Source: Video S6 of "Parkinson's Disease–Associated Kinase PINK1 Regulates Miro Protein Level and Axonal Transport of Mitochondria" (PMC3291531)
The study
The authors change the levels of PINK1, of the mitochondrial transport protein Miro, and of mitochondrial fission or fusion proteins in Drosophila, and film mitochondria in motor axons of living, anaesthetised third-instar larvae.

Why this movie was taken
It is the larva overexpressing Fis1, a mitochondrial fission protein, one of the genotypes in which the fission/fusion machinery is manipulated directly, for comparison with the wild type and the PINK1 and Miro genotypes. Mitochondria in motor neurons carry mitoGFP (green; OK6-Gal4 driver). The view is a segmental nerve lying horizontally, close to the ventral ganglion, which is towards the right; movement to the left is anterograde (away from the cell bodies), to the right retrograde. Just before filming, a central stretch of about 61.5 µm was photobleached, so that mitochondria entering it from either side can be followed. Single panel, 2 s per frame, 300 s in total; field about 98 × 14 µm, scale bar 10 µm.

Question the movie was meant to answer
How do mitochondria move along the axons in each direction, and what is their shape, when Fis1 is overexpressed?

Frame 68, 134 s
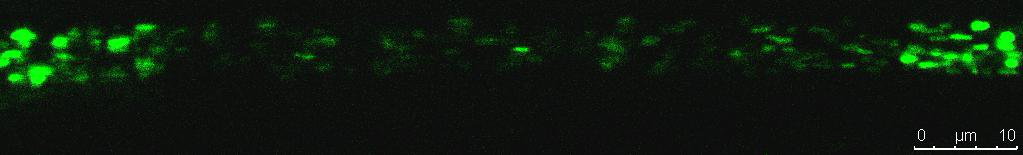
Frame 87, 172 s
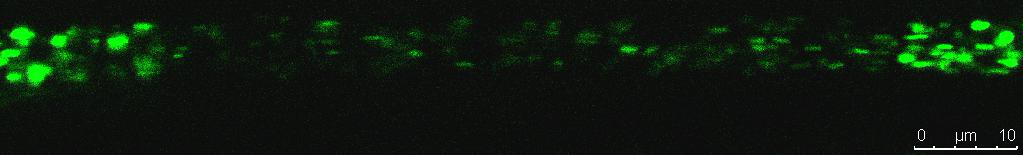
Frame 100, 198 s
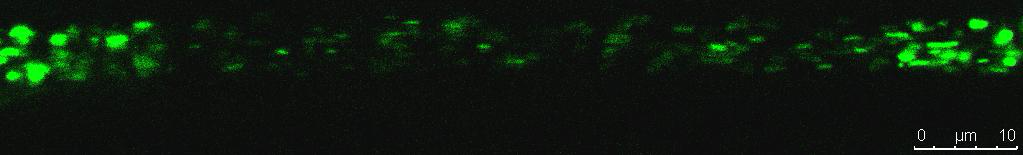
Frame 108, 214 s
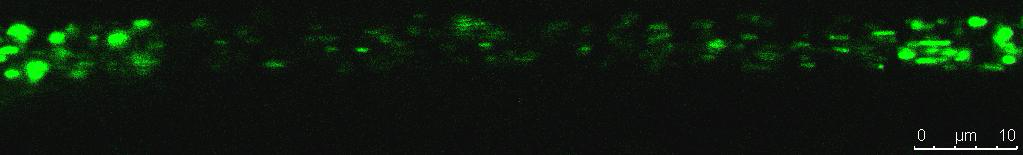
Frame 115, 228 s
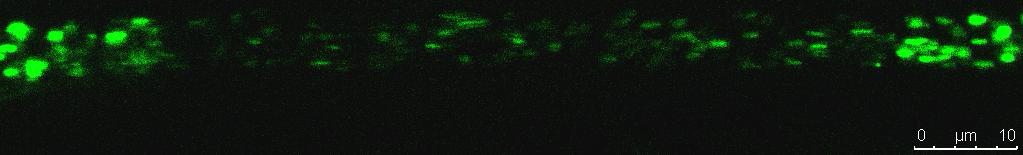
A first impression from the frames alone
A tiny, compact, bright mitochondrion persists alone for nearly 3 min, and may have come off the underside of a parked mass. Seen: from about 126-134 s a small body lies under the parked mass. At 134-154 s a short strand perpendicular to the axon seems to link it to the mass. It then creeps anterograde, passes along a parked oval (hard to resolve at 180-188 s), is clear by 196-198 s, and stays a round, sub-micron body to 300 s without visibly joining a neighbour. The earlier notes excluded birth from the oval, but not birth from the mass. Established: in mammalian cells Fis1 has been linked to division near mitochondrial ends that yields small daughters bound for degradation, and PINK1 acts in mitochondrial quality control. Inference: this could be a small fission product, a mitochondrial fragment inside a degradative organelle, or simply a small mitochondrion arriving from the cell body in an edge axon. Anterograde travel is unexpected for degradative cargo, which usually returns toward the soma. The perpendicular strand could be two overlapping mitochondria, and identity across 180-188 s is inferred from steady progress.

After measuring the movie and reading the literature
Tiny mitochondrion passes a parked mass, not shed
The tiny bright mitochondrion at the nerve's edge is real, but it stands clear of the parked clump, nearer the cell bodies, before passing beneath it, so the clump did not shed it; where it came from before that cannot be settled, and similar travelling dots occur in the wild-type movie.

What cannot be settled comes first. The dot has no degradation marker, whole nerves are labelled, and for three frames (61-63) its light cannot be separated from a long shuttling mitochondrion. Its origin before 126 s is therefore inferred.

The body itself is real. One dot, in one movie, is followed from 126 to 300 s. Isolated, it measures about 0.45 x 0.37 um and stays compact. It moves away from the cell bodies in starts and stops at a net 0.083 um/s. Its passage along the parked oval is a continuous kymograph line, although the dot is not separately resolved there.

The proposed birth from the parked mass is not supported. In 3 of 3 frames just before the passage (64-66) the dot lies clear of the mass on the ganglion side, and only then moves beneath it. The mass shows no step loss, a weak test because of saturation. The strand is partly upheld: light above the dot exceeds its own halo by about 30 grey levels. It accompanies the dot, so it is not a fixed tether; its cause is unknown.

Earlier still, a small spot is present in 5 of 5 frames (56-60) nearer the ganglion. I think it is the same body arriving. Three measurements speak against that: the spot is dimmer than the dot, a peak remains near its place in frames 65-66, and the step between frames 63 and 64 is faster than any of 72 other tracked steps. The rival is that the long mitochondrion shed the dot from its tip. In a narrow box it loses about 3,450 units, close to the dot's 4,066. But it loses as much at other times without shedding, and a full-lane sum shows no loss. I leave 15% for this.

The wild-type movie holds two comparable anterograde dots, one followed for 140 s, and PINK1-RNAi a third, somewhat larger: 2 of 5 movies opened. Such dots therefore do not require Fis1. Frequencies cannot be compared.

The source paper plots mitochondria under 0.8 um as about half of the anterograde class in Fis1 larvae and about 15% in wild type. The nearest opened paper, PMC4705540, reports that moving axonal mitochondria are smaller than parked ones and requires a lasting size change to call fission; nothing here meets that. The likeliest reading is an ordinary small mitochondrion crossing others in projection.

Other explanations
1. Shed from the parked mass: about 2%. Against: position in 3 of 3 frames before the passage, no step loss. For: extra light over the dot, more than its halo, unexplained.
2. Shed from the tip of the long mobile mitochondrion about frames 61-64: about 15%. For: the dot first stands clear beside that tip; in a narrow, haze-subtracted box the long body falls from 13,493 +/- 927 (frames 44-53) to 10,043 +/- 722 (88-99) at equal length (1.90 and 1.88 um), a loss of about 3,450 against the dot's 4,066. Against: the same signal falls equally without shedding (12,257 to 8,061 in frames 52-55, back to 13,598 at 58; 9,488 to 4,922 in 99-107), the full-lane measure shows no loss, and the long body partly leaves the field at frames 71-76. Undecided, not excluded.
3. Degradative organelle or fragment, or appearance from out of focus: about 3%. No marker. The haze under frame 64 reads 49, 54 and 46 before, near and after the event, so it was not used up.
4. Noise, compression or splice: excluded; dot followed through 87 frames, no duplicate frames.

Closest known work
Nearest opened: PMC4705540 (passages). Same: mito-GFP in larval segmental nerve axons; moving mitochondria average 0.42 um2 and stationary 0.73 um2; 35 fusion/fission events, 27 between stationary and moving and 8 between moving mitochondria. Differs: single labelled axons and a required size change over 0.1 um2 plus clear visual cues; no Fis1-OE in the passages read. Nothing is left as new, as no event here meets such criteria.
PMC3291531 (source, opened): small motile mitochondria plotted as common in Fis1-OE and present in wild type; no individual followed.
PMC6258764 (abstract only): MFF sets the size of mitochondria entering cortical axons.
PMC10998583 (abstract only): tail-autotomy fission; no such neck is demonstrated here.
The mammalian end-division result was searched for and not found; untested lead.

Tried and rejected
Mass balance on the parked mass: no step, weakened by saturation. Mass balance on the long body: a narrow box favours shedding, the full lane does not, and losses of that size also occur without shedding. Halo as the sole cause of the strand: rejected. My earlier statement that the link needs only 0.25 um/s averaged over four frames; the single step 63-64 is faster. Compact-spot tracker over six movies: finds isolated dots only; PINK1-OE and Miro-OE hits failed by eye. Gaussian fits unusable while the dot overlaps the oval. First script failed to import a library.

